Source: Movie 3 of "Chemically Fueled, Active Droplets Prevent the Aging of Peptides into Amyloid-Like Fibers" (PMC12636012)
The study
The authors work in a cell-free system with a short synthetic peptide, Ac-(FY(OMe)RCG)2D-OH. A carbodiimide fuel transiently converts its C-terminal aspartate to an anhydride, and the fuelled peptide forms droplets (simple coacervates). Without fuel, the peptide can slowly assemble into amyloid-like fibers. They test how fuelling affects this ageing.

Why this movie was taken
It is a fluorescence recovery after photobleaching (FRAP) experiment on a droplet kept fuelled for 3 days. Samples had 5.0 mM peptide in 200 mM MES, pH 5.3, with 25 mM EDC, under mineral oil loaded with 1 M DIC as lasting fuel. Confocal view, one panel, shown in a false-colour intensity scale (brighter means more fluorescence). The dye is probably an NBD-labelled version of the peptide, as in the FRAP of fresh droplets; this is not stated for this movie. The printed clock runs from -1.5 to 59.9, presumably seconds with bleaching near 0, about 0.2 s per distinct frame. Scale bar 1 µm.

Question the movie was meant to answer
How does fluorescence in a 3-day-old droplet behave after bleaching, and what does this say about the mobility of its contents?

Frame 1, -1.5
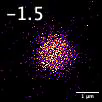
The droplet is a dense, peptide-rich phase in water, held together by many weak contacts, probably among the aromatic phenylalanine and O-methyl-tyrosine side chains and the arginines. Carbodiimide fuel dehydrates the C-terminal aspartate into a cyclic anhydride, removing its two negative charges and favouring condensation; water hydrolyses the anhydride back to the original peptide. The droplet therefore persists through continual activation and deactivation, here sustained for 3 days by DIC seeping from the oil. Unfuelled peptide can instead slowly stack into amyloid-like fibers, whose locked β-sheets would hold molecules in place. Cysteine disulfides could also stiffen an old droplet.

Bleaching will destroy dye without removing peptide, so any return of signal must come from unbleached labelled molecules moving in, either from elsewhere in the droplet or from the surrounding solution. A liquid should refill; a gel or solid should stay dark.

At -1.5, before the bleach, the droplet holds concentrated fluorophore, probably NBD-peptide, in a roughly round body about 2 µm across, with very little signal outside. No fibers project from it, but roundness alone cannot prove fluidity, because a droplet can harden without changing shape. The speckle is mostly detector noise at low photon counts, so internal structure cannot be judged.

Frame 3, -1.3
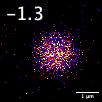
The droplet did not visibly change over this 0.2 s: it keeps about the same size, place and overall brightness, and the solution around it stays nearly dark. Its labelled molecules therefore remain concentrated in the dense phase, giving a second baseline before the bleach.

A steady droplet does not mean still molecules. If the peptides are swapping places inside it, each one that leaves a spot is replaced by another with the same label, so the average signal stays flat whether the interior is liquid or solid. Only bleaching, by marking one population, can tell these apart. The speckle has rearranged completely, but photon noise does this from frame to frame, so it is not evidence of flow. Fuel turnover between anhydride and aspartate, if continuing, would be equally invisible here, because the dye does not report that chemistry directly.

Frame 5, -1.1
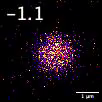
The droplet again shows no visible change: its labelled molecules stay concentrated in the same compact body, with almost none detectable in the surrounding solution. Three baseline frames now agree to within the noise, so the imaging light is not obviously bleaching the dye over these 0.4 s, and the droplet is not drifting, dissolving or fusing. A later loss of signal could therefore be credited to the bleach itself.

The signal is strongest toward the middle and fades toward the rim. That need not mean a denser core: a droplet only about 2 µm across is close to the depth a confocal section collects, so its thicker centre probably contributes more dye than its thin, curved edge. Whether the peptides inside are mobile or locked remains untested.

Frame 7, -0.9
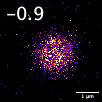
The droplet again did not visibly change: its labelled molecules stay concentrated in one compact, roughly round body, and the small differences in brightness and at its edge are no larger than the flicker between earlier frames. The bleach has not yet happened, so this is a fourth baseline and says nothing new about mobility.

The nearly dark surroundings do matter for what follows. If the dye signal is a fair guide, the dense phase holds most of the labelled molecules and the solution only a sparse supply. Should only part of the droplet be bleached, the quickest refill would probably come from unbleached neighbours inside it. Should the whole droplet be bleached, recovery would depend on exchange with that dilute pool across the droplet surface, and could be slow even if the interior were liquid. The bleached area will therefore shape how any recovery is read.

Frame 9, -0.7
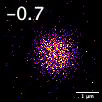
The droplet kept its shape and place: its labelled molecules remain concentrated in the same compact body, and the slight differences along its rim are within the flicker of earlier frames. In this fifth baseline, still before the bleach, its signal is about 5% below the start. That is close to the flicker, so slight dye loss to imaging light is possible but not established over these 0.8 s; there is no sign of labelled molecules escaping.

The sampling rate now matters. In related carbodiimide-fuelled droplets, the peptide diffuses at anything from about 0.007 to 4 µm² per second, depending on its partner polymer (PMC9828839). Crossing a 1 µm radius would then take from under a tenth of a second to over half a minute. If this droplet is a liquid in that range, frames 0.2 s apart over a minute should catch much of its refilling, though at the slow end mixing could still be under way when the recording stops. Amyloid-like stacking would probably hold labelled peptide far longer.

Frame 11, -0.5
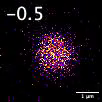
The droplet did not visibly change: its labelled molecules remain concentrated in the same compact body, and the shifts in speckle and in the faint rim are no larger than those between earlier frames. This sixth baseline, still before the bleach, leaves mobility untested.

The chemistry may run on the same timescale as the coming recovery. In related carbodiimide-fuelled peptides, aspartate anhydrides typically hydrolyse within seconds to minutes, so if fuel is still arriving after 3 days, a good share of the droplet's peptides could revert and be reactivated during this one-minute movie. Each reversion restores negative charge and probably loosens that molecule's contacts, which might keep peptides from settling into lasting β-sheet stacks. This is a guess about how fuelling could oppose ageing. The steady signal fits such turnover, but it would fit a chemically idle, hardened droplet equally well.

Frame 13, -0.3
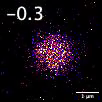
The droplet did not visibly change: its labelled molecules remain concentrated in the same compact body, and the slightly dimmer look and altered rim are within the flicker of earlier frames. This seventh baseline, still before the bleach, leaves mobility inside untested.

The droplet's stillness does say something about its surroundings. A sphere about 2 µm across, free in water, should wander by roughly 1 µm in the 1.2 s recorded so far, yet this one has stayed in place to within a small fraction of its width. It is therefore probably resting on or stuck to the chamber surface, unless the movie was aligned afterwards to keep it centred. Such anchoring would help the test, because later changes in signal would be less likely to come from the droplet drifting or leaving focus. It does not show hardening, since a liquid droplet can also adhere to glass.

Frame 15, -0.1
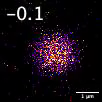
The droplet did not visibly change: its labelled molecules remain concentrated in the same compact body, and the slightly brighter centre and altered rim are within the flicker of earlier frames. This eighth baseline is probably the last before the bleach. Over 1.4 s the droplet has neither grown nor dissolved; its signal has edged down by roughly 5%, barely beyond the flicker, which is negligible beside the loss a bleach should cause. The two halves of the body are also equally bright on average, so a lopsided signal after the bleach could not be blamed on its original shape.

One earlier inference needs softening. If the dye is NBD, the nearly dark solution may exaggerate how few labelled peptides it holds, because NBD glows very weakly in water and brightly in hydrophobic surroundings (PMC8270269). The dilute pool that could resupply a bleached droplet may therefore be larger than it looks. The label also reports only the peptides that carry it: if unlabelled peptide had locked into β-sheets that exclude the bulky dye, the remaining labelled molecules could still appear mobile.

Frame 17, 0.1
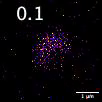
The bleach has now struck, destroying much of the dye in the droplet within one 0.2 s clock step. The loss is uneven: one side has gone nearly dark, while the opposite side keeps a dimmer patch inside the droplet's former outline. The peptide itself is presumably all still there, since dissolving or drifting would not suddenly darken one side and leave the rest in place.

The surviving side is also clearly dimmer than before. Either stray laser light bleached it directly, or mobile peptides were already carrying bleached label across the droplet during the pulse; this frame cannot separate these.

The droplet now holds an internal reservoir of unbleached peptide beside a depleted zone. If the interior is liquid, the dark side should fill as the surviving side gives up label, evening out the contrast without raising the total. A rise in the total would instead point to supply from solution. A locked β-sheet network should preserve the lopsided pattern.

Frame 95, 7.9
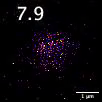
Labelled peptide has begun to creep from the surviving side of the droplet into the bleached side, but slowly. For the first 3 to 4 s the dark half stays near 16% of its pre-bleach signal, then rises to about 19% by 6 to 8 s, while the surviving half slips from about 49% to 45%. Their imbalance falls only from about threefold to 2.4-fold. The speckle that seems to outline the whole body again is therefore mostly the faint remainder after the bleach, with a little label added.

The total stays near a third of its starting level, and one side loses as the other gains, which favours redistribution inside the droplet over supply from solution. The dark sector also keeps its place, so the droplet has not simply rotated. At 0.1 µm² per second, diffusion across a radius a little under 1 µm would have nearly erased the imbalance by now. Movement is at least ten times slower, as in a very viscous liquid, or only part of the peptide is moving. A completely frozen β-sheet network already looks unlikely for the labelled molecules.

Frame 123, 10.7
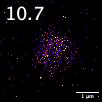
Labelled peptide continues its slow spread into the bleached side over these 2.8 s. That half averages about 21 to 22% of its pre-bleach signal, against 19% just before, although the step is hardly larger than the flicker. The surviving half remains about twice as strong, so most of the imbalance made by the bleach is still there.

The slow pace narrows the choices. A locked network would hold the pattern unchanged, while a thin liquid would already have erased it. A dense liquid, whose peptides keep breaking and remaking contacts among aromatic rings and arginines, would give this gradual evening-out; so would a mixture of a mobile fraction and a stuck one, and 10 s is too short to separate them.

The whole droplet also remains dimmer than before the bleach, so fresh label has not replaced much of the bleached peptide from solution. Supply across the surface therefore looks slow, or the solution holds little labelled peptide.

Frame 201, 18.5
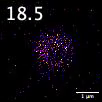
Labelled peptide is still mixing only slowly over these 7.8 s. The bleached half holds about 22% of its pre-bleach signal and the surviving half about 43%, so the imbalance remains nearly twofold. The flatter look at 18.5 is a moment's flicker, because the surviving side stays stronger throughout.

The low total alone does not reveal a solid fraction. The bleach destroyed about two thirds of this small droplet's signal, so even a perfectly liquid interior could only share out what survived. The imbalance between the two sides is what bears on mobility, and it is large: after 18 s peptide has exchanged across less than 1 µm only in part. That suits diffusion of well under 0.1 µm² per second, or a slower fraction alongside a faster one.

Exchange with the solution remains undetectable after 18 s. Fuel turnover could still be cycling peptides between anhydride and aspartate, but either few labelled ones swap across the surface or imaging bleaches them about as fast as they arrive.

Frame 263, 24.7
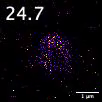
The droplet keeps a gradient of unbleached peptide through these 6.2 s, still strongest on the side the bleach spared. The bleached half edges up to about 24% of its pre-bleach signal, while the surviving half stays near 44%; the total is steady. The narrower, patchier look at 24.7 is flicker and not shrinkage, because the full width is occupied again within a moment either side.

The gradient's fixed direction is informative. Circulating flow or tumbling of the droplet would have carried the bright side around, so label is probably moving by diffusion in a body that does not turn, as expected if it adheres to the chamber. A β-sheet network holding part of the unbleached label would also keep the bright side in place, but it would not let the dark half keep gaining. The two could coexist.

No bright strand persists inside the droplet, which gives no sign of label-rich fibers; unlabelled or very thin ones would escape notice.

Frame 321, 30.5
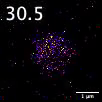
The droplet shows little further change over these 5.8 s. The bleached half stays near 24 to 25% of its pre-bleach signal and the surviving half near 44%, a 1.8-fold imbalance. The total neither rises nor falls beyond the flicker, so exchange with the solution remains undetectable half a minute after the bleach.

This imbalance is left over from the bleach. Its bright side is the side the bleach spared, whereas before the bleach both halves were equally bright, so a difference in thickness or labelling present from the start cannot explain it. The edge is soft and the speckle within it keeps rearranging, as photon noise does.

Thirty seconds is long for a molecule to stay on one side of a droplet less than 1 µm in radius. Peptide may be held through many successive contacts that slow all of it, or a fraction may be caught in stickier or partly stacked regions. The gain already made by the dark half means that the labelled peptide is not all locked.

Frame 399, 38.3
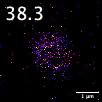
Labelled peptide keeps evening out very slowly over these 7.8 s. The bleached half reaches about 25% of its pre-bleach signal, the surviving half stays near 44%, and the total is unchanged, so net resupply from solution remains undetectable and imaging is not obviously draining the remaining dye. The apparent flatness at 36.9 and 38.3 is flicker: the spared side is still about 1.7 times stronger.

A persistent gradient need not require two populations. If all the labelled peptide diffused at about 0.004 µm² per second, an imbalance across a droplet of 0.85 µm radius would fade over roughly 50 s, leaving about half of it now, which is close to what is seen. A faster fraction beside a more slowly moving or stuck one could give a similar curve.

In related fuelled droplets, peptide in the densest phase diffused at about 0.007 µm² per second (PMC9828839), so mobility this slow can belong to a thick liquid and is not by itself a sign of ageing.

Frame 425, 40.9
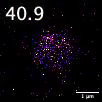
The droplet changes little over these 2.6 s. Its bleached half holds about 26% of its pre-bleach signal and its surviving half about 44%, so unbleached peptide still lies mainly on the side the bleach spared. Neither the total signal nor the outline changes beyond the flicker, and mixing is unfinished.

The imbalance has shrunk steadily since the bleach without reversing, which slow diffusion predicts. One contribution could come from the test itself. Intense light can generate reactive oxygen that oxidises cysteines and links neighbouring peptides, so the bleached region might have become stiffer and slower to refill. That is a guess, but it would mean part of the delay reflects the measurement and not three days of ageing. Slow entry of label into the once dark half, matched by loss from the spared half, remains the main evidence for mobility.

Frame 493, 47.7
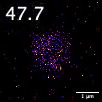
Labelled peptide continues to even out over these 6.8 s: the bleached half rises slightly to about 27% of its pre-bleach signal while the surviving half slips to about 42%. The imbalance, near 1.7-fold just before, is now about 1.55-fold. Gain on one side and loss on the other, with no clear change in total, is what diffusion inside a closed droplet should give. The differences between single moments, such as the stronger side at 45.3 and the flatter look at 46.5 and 47.7, are flicker around this slow drift.

The missing resupply from solution is telling. For a protein droplet of 1 µm radius and about thousandfold enrichment, diffusion through the solution should replace the contents in about 4 s, yet exchange took over an hour, apparently because the surface resists entry (PMC11424094). A similar surface step, stronger partitioning, or losses to imaging that offset arrivals could act here. Labelled peptide can thus move inside yet rarely leave, so low overall recovery need not mean hardening.

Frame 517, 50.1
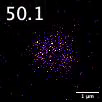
The droplet shows no distinct change over these 2.4 s. Its bleached half stays near 27% of the pre-bleach signal and its surviving half near 40%, with the total within the flicker. Even at 50.1, when label looks spread almost to the opposite edge, the spared side is still the stronger one, so a shallower gradient of unbleached peptide remains.

Imaging losses look a weak explanation for the missing resupply. To hide it, dye destruction would have to match arrivals almost exactly, at the level the bleach happened to leave, for some 50 s. Slow net exchange across the surface is simpler.

That also bears on fuel turnover. In related fuelled peptides the anhydride's half-life is about a minute or less (PMC9828839, PMC13031873). If each hydrolysed anhydride sent its peptide into solution, fresh label should gradually enter in exchange. Perhaps deactivated peptides are mostly reactivated before escaping, or the labelled version does not take part in the cycle; the movie cannot distinguish these.

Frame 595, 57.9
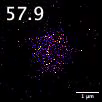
Labelled peptide is still evening out over these 7.8 s. The bleached half now averages about 29% of its pre-bleach signal and the surviving half about 41%, a 1.4-fold imbalance where there was a threefold one just after the bleach. The briefly stronger signal at 51.3 and the fairly even look at 57.9 are flicker; the spared flank remains the brighter one. The rim of the once dark side has regained more than the droplet's middle, perhaps because the bleach beam or focus treats the thick centre differently.

One alternative to movement deserves mention. Some dyes fall into a temporary dark state under intense light and recover in place, which could refill the bleached side even in a hardened droplet. That should raise the total and cannot make the spared side dimmer. Here the total is flat and the spared side has lost signal as the dark side gained, so exchange between the two is the better explanation.

Three days of fuelling therefore probably left labelled peptide mobile. Whether fuelling caused this needs an equally old unfuelled sample.

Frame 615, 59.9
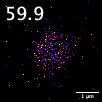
The droplet ends the recording with its labelled peptide more evenly shared but not fully mixed. Over these 2 s neither pattern nor total changes beyond the flicker: the bleached half holds about 26% of its pre-bleach signal and the spared half about 38%, against 16% and 49% just after the bleach. Overall signal remains near a third of the starting level, consistent with a small droplet that lost much of its dye and gained little from solution.

The whole course fits diffusion of the labelled peptide at roughly 0.003 to 0.005 µm² per second. For a peptide about 1 nm in radius that implies a viscosity of some 50 Pa·s, tens of thousands of times that of water. Its neighbours would slow it through many successive contacts without holding it for good, unlike β-sheet stacking. A faster mobile fraction beside a stuck one is not excluded.

Small labelled peptides can also move through a soft gel of unlabelled ones. The movie supports slow but real mobility of labelled peptide after 3 days; watching old droplets fuse would test whether the whole material flows.

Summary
The droplet is a dense peptide phase held together by weak, short-lived contacts. Carbodiimide fuel converts the C-terminal aspartate to an anhydride, removing negative charge and favouring condensation; water reverses this, so upkeep over 3 days needs continual fuel. The movie follows dye, probably NBD-peptide, and does not show the chemistry directly.

From -1.5 to -0.1 the droplet kept its label concentrated in a roughly round body, 1.7 to 2 µm across and equally bright on both sides. By 0.1 the bleach had cut the signal to about a third, leaving one side nearly dark and a dimmer reservoir opposite. Over the next minute the two sides slowly evened out: the bleached half rose from about 16% to 26-29% of its pre-bleach signal while the spared half fell from about 49% to 38-41%. The total stayed flat, so surviving labelled peptide probably spread through the interior. The spared side was still about 1.4 times stronger at the end. The droplet neither visibly grew, shrank nor put out fibers.

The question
Largely. The old droplet recovered slowly, partially and without a sharp plateau: label passed gradually from the spared to the bleached side (0.1, 10.7, 38.3, 57.9), while overall signal stayed well below baseline. This argues that much of the labelled peptide remains mobile after 3 days, against a fully locked β-sheet network. The pace fits diffusion near 0.003 to 0.005 µm² per second, close to the 3.4 × 10⁻³ µm² per second the authors report for fresh droplets, where a bleached spot also fills over more than a minute (Movie 2). Slow recovery therefore need not mean ageing. The low total does not prove hardening, because bleaching consumed much of the dye and little arrived from solution. A mixture of faster and stuck peptide could fit too. With one aged droplet and no unfuelled one of the same age, the movie cannot show that fuelling preserved mobility.

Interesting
1. Labelled peptide mixes inside the droplet, though slowly, yet is hardly replaced from solution: the total shows no clear rise over 60 s. Strong partitioning or a slow surface step, known in a protein droplet (PMC11424094), could explain this. Moderately sure; bleaching whole droplets of several sizes, with low-light controls for imaging losses, would test it.

2. The spared side stays brighter to the end, and the rim of the bleached side regains more signal than the centre. Slow diffusion alone accounts for most of the first; a partly stacked fraction or light-induced disulfides could add to it. The second might reflect beam shape, focus, or faster movement near the surface. Low confidence; averaging many half-bleached droplets, adding a reducing agent, and co-staining with a spectrally separate amyloid dye would help.

3. The droplet shifts by only about 0.1 µm in a minute and its dark sector does not turn, although a free droplet should wander and rotate visibly, so it probably adheres to the chamber, unless the movie was aligned. Wetting could affect ageing by seeding fibers or restricting exchange at the contact. Fairly low confidence; comparing passivated and untreated glass, with side views of droplet shape, would test it.

